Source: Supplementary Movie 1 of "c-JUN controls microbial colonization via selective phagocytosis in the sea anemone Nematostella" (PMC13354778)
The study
The authors study nematosomes, small multicellular bodies found in the gastric cavity of the polyp. Nematosomes come from the mesenteries and consist of nematocytes (stinging cells) and a second, poorly characterised cell type; two types of cilia surround them. The study asks how nematosomes deal with different Vibrio bacteria, and what the transcription factor cJUN does in them.

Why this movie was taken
It is part of the basic description of nematosomes in the polyp, before any bacterial challenge or mutant is introduced. It is a single greyscale view, apparently transmitted light, with no fluorescent marker, label, clock or scale bar. The file's caption gives no details; genotype, age, treatment, frame interval and magnification are not stated. Part of one polyp fills the view. No arrow or label marks the nematosomes; the small dark round dots seen through the translucent tissue are probably these bodies, but this is not confirmed.

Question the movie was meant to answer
Where are the nematosomes inside the polyp, and how, if at all, do their positions change over time?

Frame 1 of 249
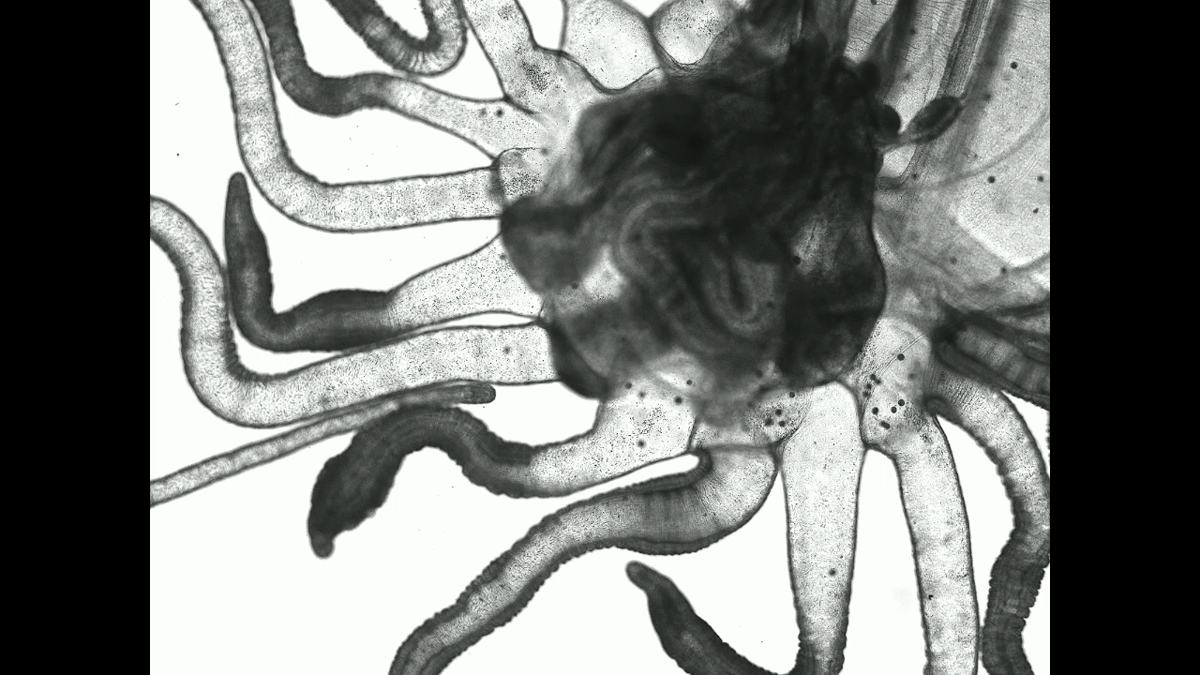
This is the oral end of a *Nematostella* polyp, a two-layered animal built around one fluid-filled gastric cavity that extends into every hollow tentacle. The folded, optically dense tissue at the centre is probably the pharynx and mouth region, perhaps with mesenteries, and the translucent body column continues beside it. In this species an ectodermal longitudinal muscle shortens each tentacle and a gastrodermal ring muscle opposes it, both working against the enclosed fluid (PMC4088927): extended tentacles have thin, pale walls, while several are shortened distally, where the thickened wall blocks more light.

The compact round bodies within this cavity are probably nematosomes, clusters of nematocytes and a second cell type, shed from the mesenteries. Known to carry motile cilia (PMC4877951), they could be carried by their own cilia, by flow from the ciliated gastrodermis, or by fluid displaced when muscles contract; the movie can show where they go, but may not separate these drivers.

At this moment they are unevenly distributed. Groups occupy the bases of a few tentacles next to the central mass, a few lie singly further out in tentacles, and others are scattered through the body column, so the tentacle lumens appear open to them. Much finer specks in the tentacle walls are probably cells or granules of the tissue itself. One frame cannot tell whether the groups are circulating, trapped or settled, and the dense centre may hide more.

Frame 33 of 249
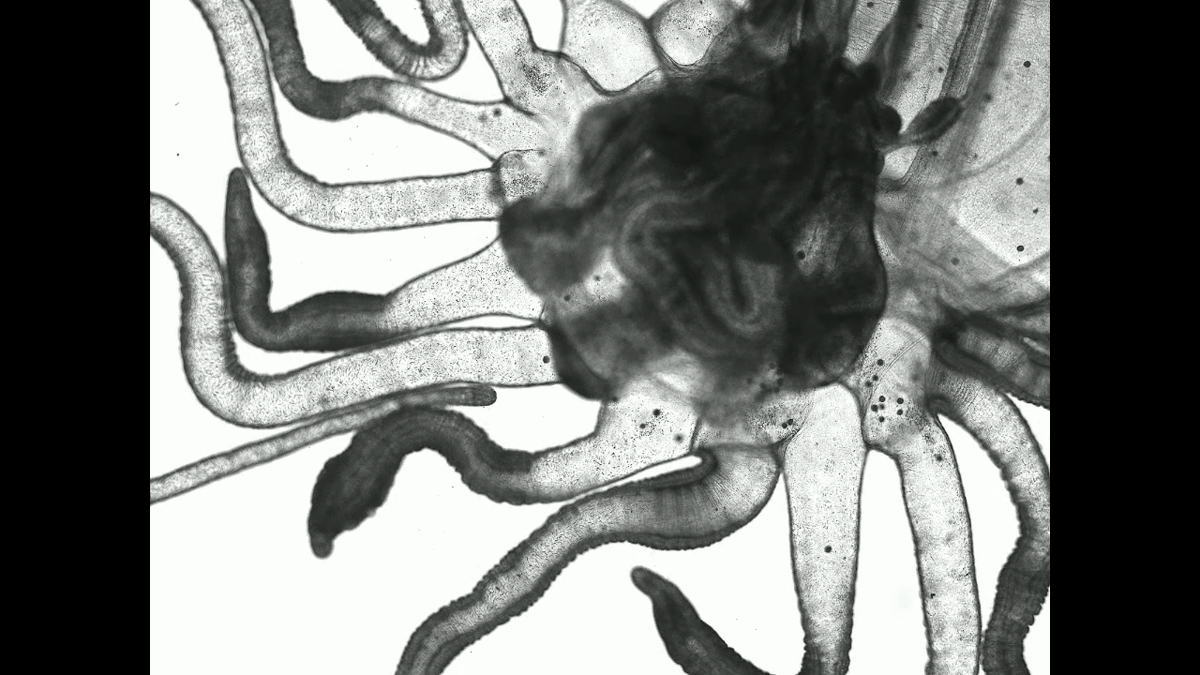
The nematosomes are circulating within the gastric cavity: the bodies noted earlier as clustered at the tentacle bases are neither trapped nor settled. They change position progressively while the tentacles and central mass barely change shape, so large muscle contractions are unlikely to be driving most of this. Ciliary transport fits better, by gastrodermal flow, the nematosomes' own cilia or both.

Transport runs both ways. One body travels steadily inward along a tentacle and disappears at the edge of the dense oral tissue; another later lies there, perhaps the same one. A second moves more slowly toward the base of a long tentacle, while one leaves the neighbouring group and enters its tentacle. Within another base, two bodies overlap, separate and move outward as a third, at a different focal depth, moves back toward the base. Such opposed paths within one lumen suggest recirculating flow, although independent swimming remains possible. Body-column nematosomes also shift.

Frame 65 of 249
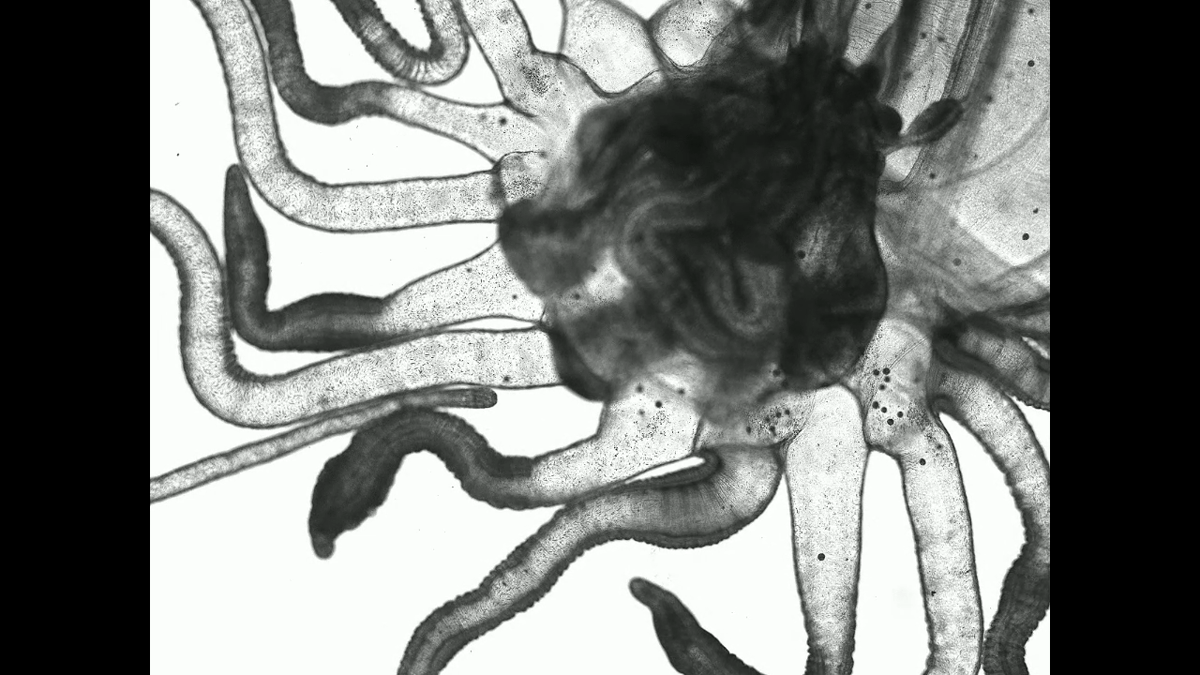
The nematosomes keep exchanging between the central cavity and the tentacle lumens, and individual bodies can reverse direction. The one waiting at the edge of the dense oral tissue now travels back out along its tentacle, drifts toward the side wall and slows almost to a stop as it nears it. In the long tentacle, the body that had been creeping inward stalls, then moves slightly outward. Two bodies now occupy a neighbouring tentacle base that had none visible, and another emerges from the oral tissue into the next base while one there continues inward.

Because the tentacles hardly change shape, this still favours ciliary transport. Turning and slowing fit recirculating flow with weak regions, but a ciliated body could also change its swimming course or touch the wall.

The groups also differ: one compact cluster spreads into separate bodies, whereas the largest reshuffles but stays at its tentacle base, perhaps in a local eddy. Membership of a group therefore seems loose rather than adhesive.

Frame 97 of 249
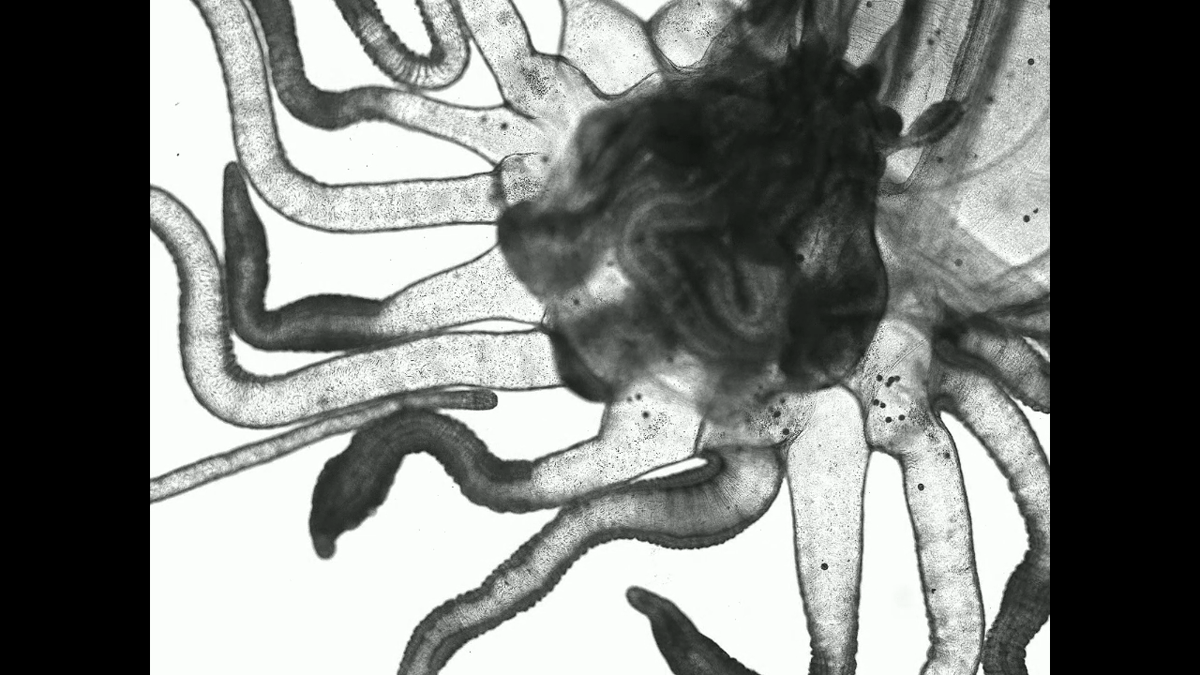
The nematosomes keep shuttling in and out of the tentacles, and contact with a tentacle wall does not hold them for long. The body that had slowed beside its tentacle wall turns inward again and disappears at the edge of the dense oral tissue, so its pause was not lasting attachment. The two bodies in the neighbouring base part: one returns to the oral edge and is lost, the other drifts outward along the wall, then slows. In the next base, opposed movement persists at close range: one nematosome passes inward and is lost over or behind the oral tissue, the darkest drifts outward, and another edges inward along the side wall.

Speed also varies by place. A nematosome leaving the largest group moves clearly down its tentacle, while the one in the long neighbouring tentacle creeps only slightly outward. That large group rearranges, several members drawing close together, yet stays in its base. In the body column, one nematosome travels on steadily while another holds its place; nematosomes are known to come to rest on the inner body wall (PMC4877951), and this one may have done so.

With tentacle shape nearly constant, these local differences suggest uneven ciliary flow, probably recirculating in each lumen, although self-propulsion or brief wall contact could contribute.

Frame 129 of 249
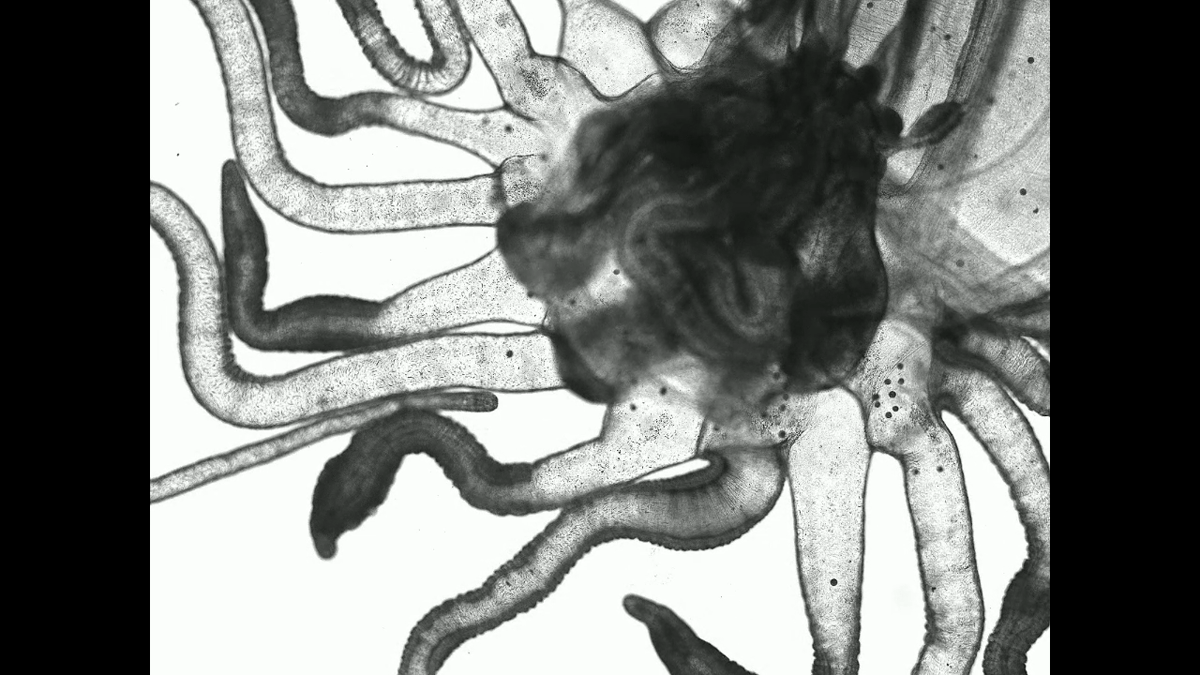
A nematosome re-enters the wide tentacle, empty since the earlier body disappeared at its oral edge; it may be the same one. It emerges from the edge of the dense oral tissue and moves outward at a fairly steady pace, while the tentacle wall stays still. Delivery from the central cavity therefore does not need a visible contraction of that tentacle, which again favours cilia.

In the next base, the darkest nematosome, earlier drifting outward, turns back and gains speed toward the oral tissue, while its neighbour creeps outward along the side wall. The body that had moved down from the largest group also stalls, then returns inward as another near the wall moves outward. Such paired reversals are what recirculation within each lumen would produce, although ciliated bodies could also steer themselves. Farther out, this tentacle's wall begins to pucker slightly, so some fluid displaced by muscle cannot be excluded there, but it would not by itself send the two bodies opposite ways.

Close approach does not lead to adhesion: members that had drawn together in the largest group spread apart but stay in their base. In the body column, one nematosome travels on while another keeps its resting place. The body in the long tentacle still drifts slowly outward.

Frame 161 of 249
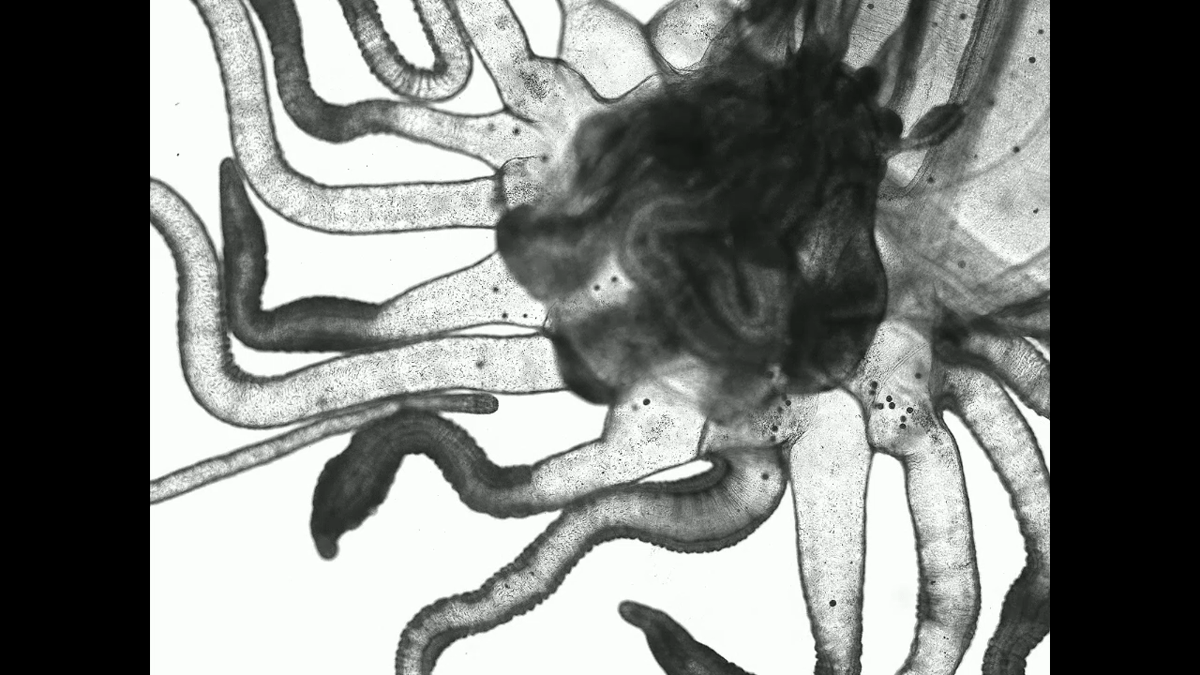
The nematosomes re-enter another tentacle, and they turn back well short of its tip. Three bodies lie in the broad base of the tentacle whose distal half is contracted, which held two earlier and had since nearly emptied. Two creep outward along one side, while the third slows and begins to edge inward.

In the next tentacle, the recent arrival moves outward, slows, drifts toward the side wall, then starts back. Turning while crossing the lumen is what a recirculating loop with outward and return lanes would produce, though a ciliated body could also steer this way. That tentacle's walls stay nearly still, so no pumping contraction of its own accompanies the turn.

Muscle does act elsewhere. The tentacle beyond the largest group starts to contract: its wall thickens and puckers in a short band far from the base. The two bodies that lay in it both move back into the group, so displaced fluid may have helped, although one had turned inward before the band was conspicuous.

Exchange goes both ways: one nematosome leaves a basal group and enters the curved tentacle. The body in the long tentacle keeps drifting slowly outward, so travel distance differs between lumens.

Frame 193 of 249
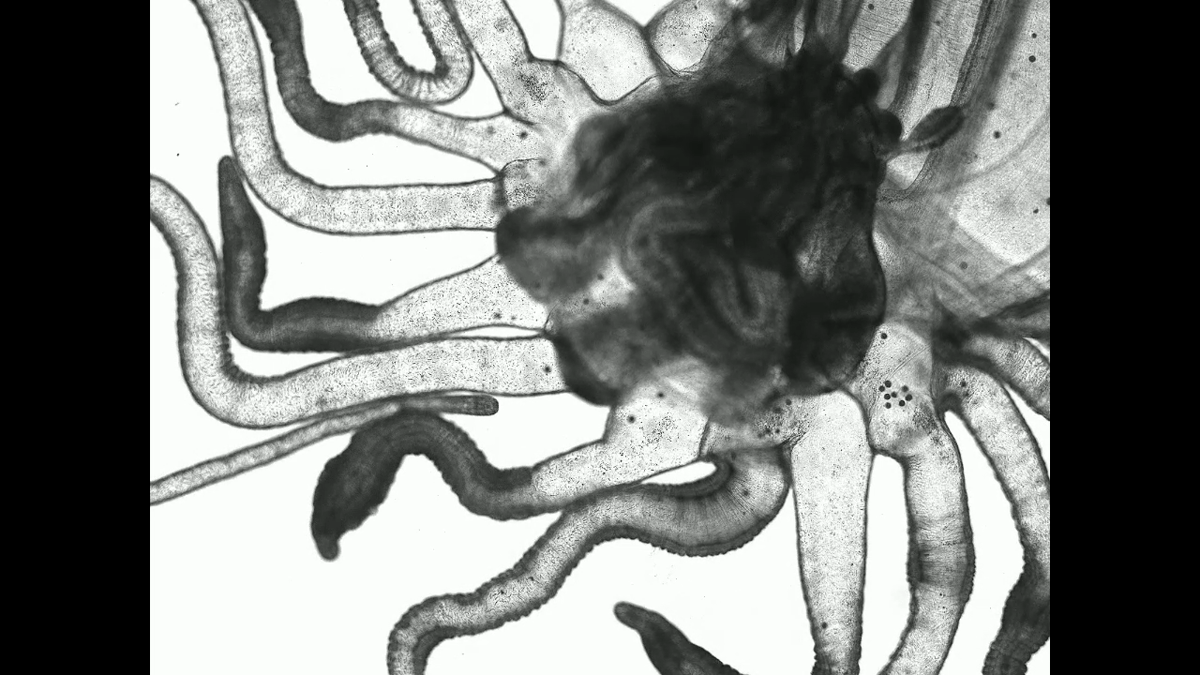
Muscle now adds a visible force to the circulation. In the tentacle beyond the largest group, the contracted band darkens and spreads toward the base; wall between its outer edge and the base shortens by about a quarter. Longitudinal muscle is the likely actor.

Most members of that group first shuffle in place, then shift inward and draw closer, still inside their base. The outermost drifts slightly outward before reversing and speeding up. Fluid pushed out of the shortening tentacle could cause this inward shift, though an eddy could too. Another body appears nearer the oral tissue and moves away from the group, toward the body column.

Elsewhere transport goes on without such contraction. The recent arrival in the wide tentacle moves inward, gains speed and nearly reaches the dense oral tissue, but is still visible beside it, so its return is not complete. In the curved tentacle, one body continues outward, crosses the lumen and slows, while another approaches that tentacle's base from the neighbouring group. In the next base, two nematosomes overlap and then separate, again without lasting adhesion.

These opposed, staggered movements still need cilia as well as muscle. The body in the long tentacle creeps outward; cilia-driven flow and self-propulsion remain unseparated.

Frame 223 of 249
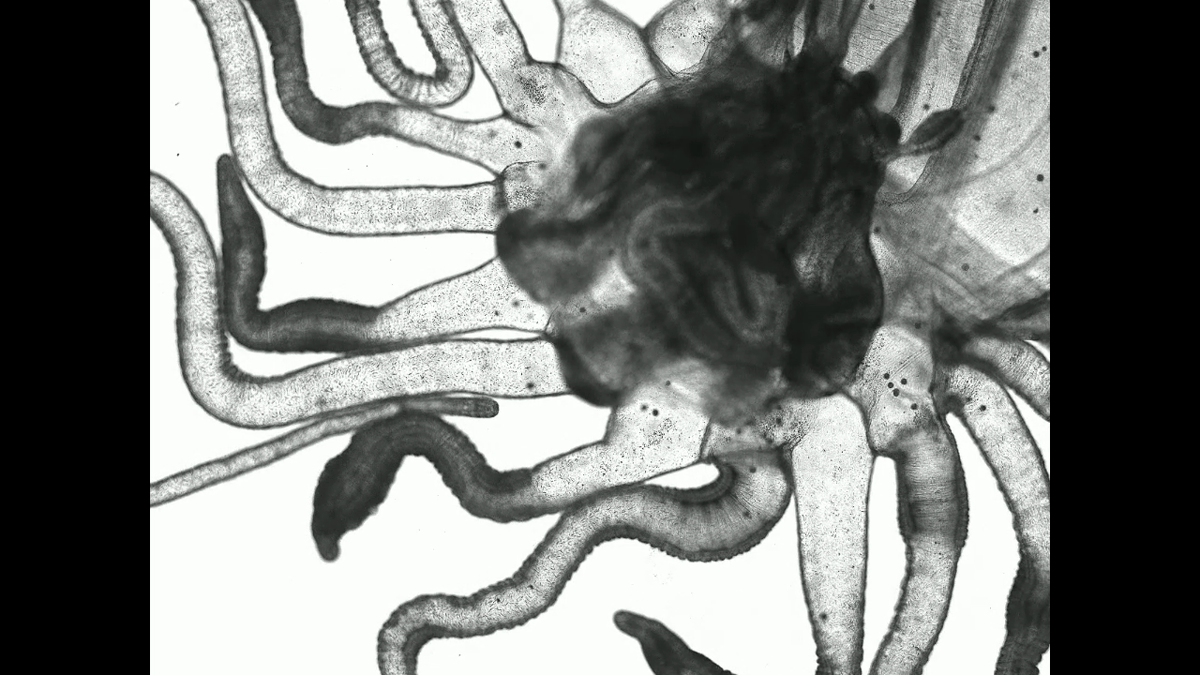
The nematosomes leave their largest group for the body column, as the tentacle beyond it goes on contracting. The body that had moved away passes the inner edge of the base and travels on beside the oral tissue into the column. A member of the group follows and has just reached that edge. A third passes along the side wall until it is no longer visible. The group falls from about eight to five or six, more loosely spaced. One body also drifts outward in the neighbouring tentacle.

The contraction, already under way, spreads: wall thickening and folding extend closer to the base, and the wall from its outer edge inward has lost about half its length since the band formed. Displaced fluid could therefore help push nematosomes out, but ciliary flow or their own swimming could carry them along the same path.

Elsewhere the circulation continues. In the curved tentacle, one nematosome edges inward, then heads outward again as a second enters from the basal group. In the broad base of the thickest, most shortened tentacle, one moving inward and one moving outward converge while a third appears at the oral edge. The body in the long tentacle has stalled, perhaps edging back.

The body in the wide tentacle turns outward again beside the oral tissue and drifts toward the side wall. A recirculating eddy at the tentacle base fits this, although self-steering remains possible.

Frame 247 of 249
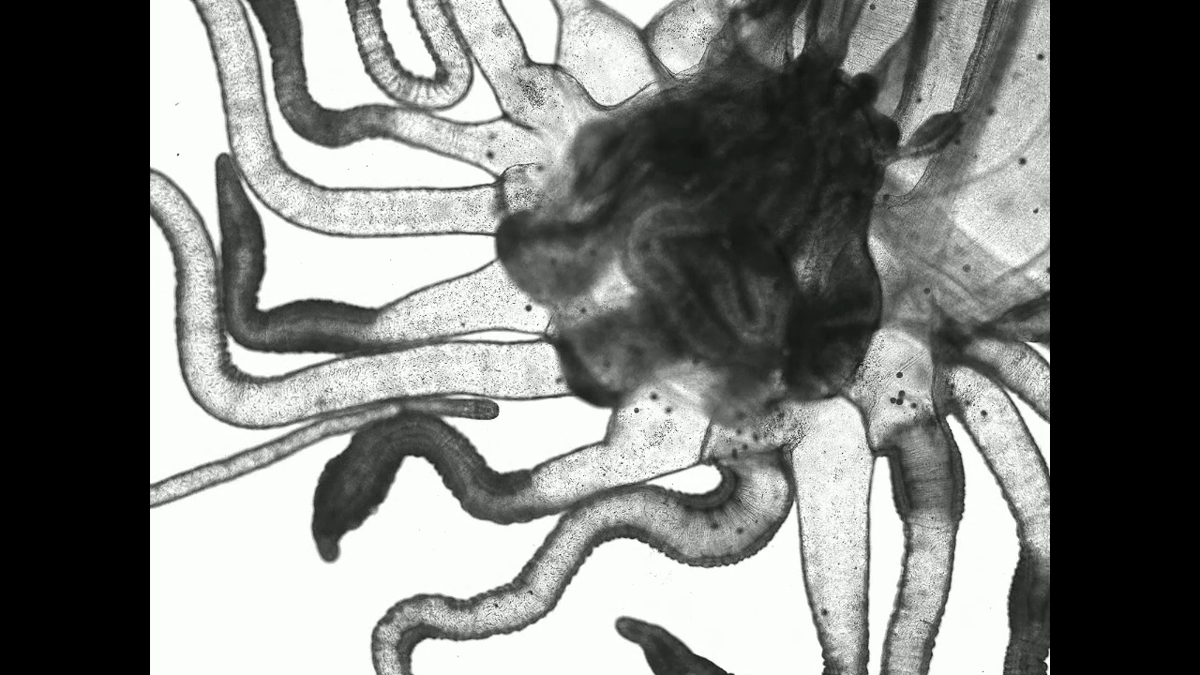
The nematosomes repeat the same cycle of export, turning and regrouping. The body in the wide tentacle turns inward again, gains speed and reaches the edge of the dense oral tissue, where it is only partly visible. In the broad base of the most shortened tentacle, one body moves outward along one side while another curves across the base and turns back along the opposite side. A third, between them, edges inward. These paths fit a local eddy, although self-steering is not excluded.

The member that left the largest group crosses the inner edge of its base and moves slowly on into the body column, a clear passage from a tentacle base to the central cavity. Bodies also show at the base of the neighbouring tentacle, near where one was lost along the side wall, so some may have crossed into that lumen. The curved tentacle is filling: two nematosomes advance outward and a third follows, while more gather in the neighbouring group.

About five members remain clearly visible in the largest group, and three converge while the innermost barely moves. The contraction does not relax: thickened wall now reaches the base, and its outer edge has been drawn closer still. Fluid is therefore probably still being displaced here, yet the group partly tightens rather than being swept out.

The body in the long tentacle edges back only slightly. Cilia-driven flow remains the best explanation overall, with a muscle contribution beside this tentacle; whose cilia dominate is unresolved.

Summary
The polyp's gastric cavity forms one fluid compartment with the hollow tentacles, and most of the probable nematosomes move through it continuously. At frame 1 they are clustered in a few tentacle bases, with single bodies further out and in the body column. By frame 33 they travel both ways between the central region and the tentacles. Individuals slow, reverse and return: in one wide tentacle a body approaches the side wall by frame 65, goes back out of sight by frame 97, and a body (perhaps the same one) re-emerges by frame 129. After another turn outward beside the oral tissue, it is back at the oral edge, partly visible, at frame 247. The largest group reshuffles in its base, tightens near frame 193, loses members to the body column by frames 223–247 and partly regroups. For roughly the first half, transport occurs while tentacle walls barely move, so cilia-driven recirculation is the best explanation, with the source of ciliary force unresolved. From about frame 140 the tentacle adjoining the largest group contracts progressively, so muscle-displaced fluid may add to transport there.

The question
The movie answers this partly. The candidate nematosomes lie in the body column, near the oral tissue and inside several tentacles, mostly at their bases (frame 1). Their positions change throughout: they exchange between lumens and the central region (frames 33–97), enter and turn back within tentacles (frames 129–193), and pass from a tentacle base into the body column (frames 193–247). Some stay in one region, such as the body moving back and forth in the long tentacle and one that keeps its place in the body column. Their identity is unconfirmed, the dense oral tissue hides their paths through the centre, and without a time or distance scale no absolute speed can be given. The mechanism is also not shown directly.

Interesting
Nematosomes gather repeatedly in one tentacle base without lasting contact (frames 1–247). This could mean that an eddy retains them, perhaps concentrating them where the tentacle joins the cavity. The gathering is clear; the eddy is moderately likely. Passive tracer beads of similar size and density would follow the same paths if flow retains them.

Travel differs between neighbouring lumens: one body creeps in the long tentacle while others make faster excursions and turn back. Ciliary beating or lumen shape may differ locally. I am fairly sure of the difference, less of its cause. Bead velocimetry with high-speed imaging of gastrodermal cilia, plus isolated nematosomes in still medium, would separate flow from self-propulsion.

The contraction beside the largest group spreads toward the base by recruiting new wall. Its outer edge stays at the same wall marks, and wall between there and the base shortens to about 40% of its length from frame 161 to 247. No relaxation follows behind, so it is a spreading contraction rather than a travelling pulse. I am fairly sure of this pattern in one event, but not that it expels nematosomes, although two leave for the body column meanwhile. Longer recordings, calcium imaging of the muscle and muscle relaxation could test the link.

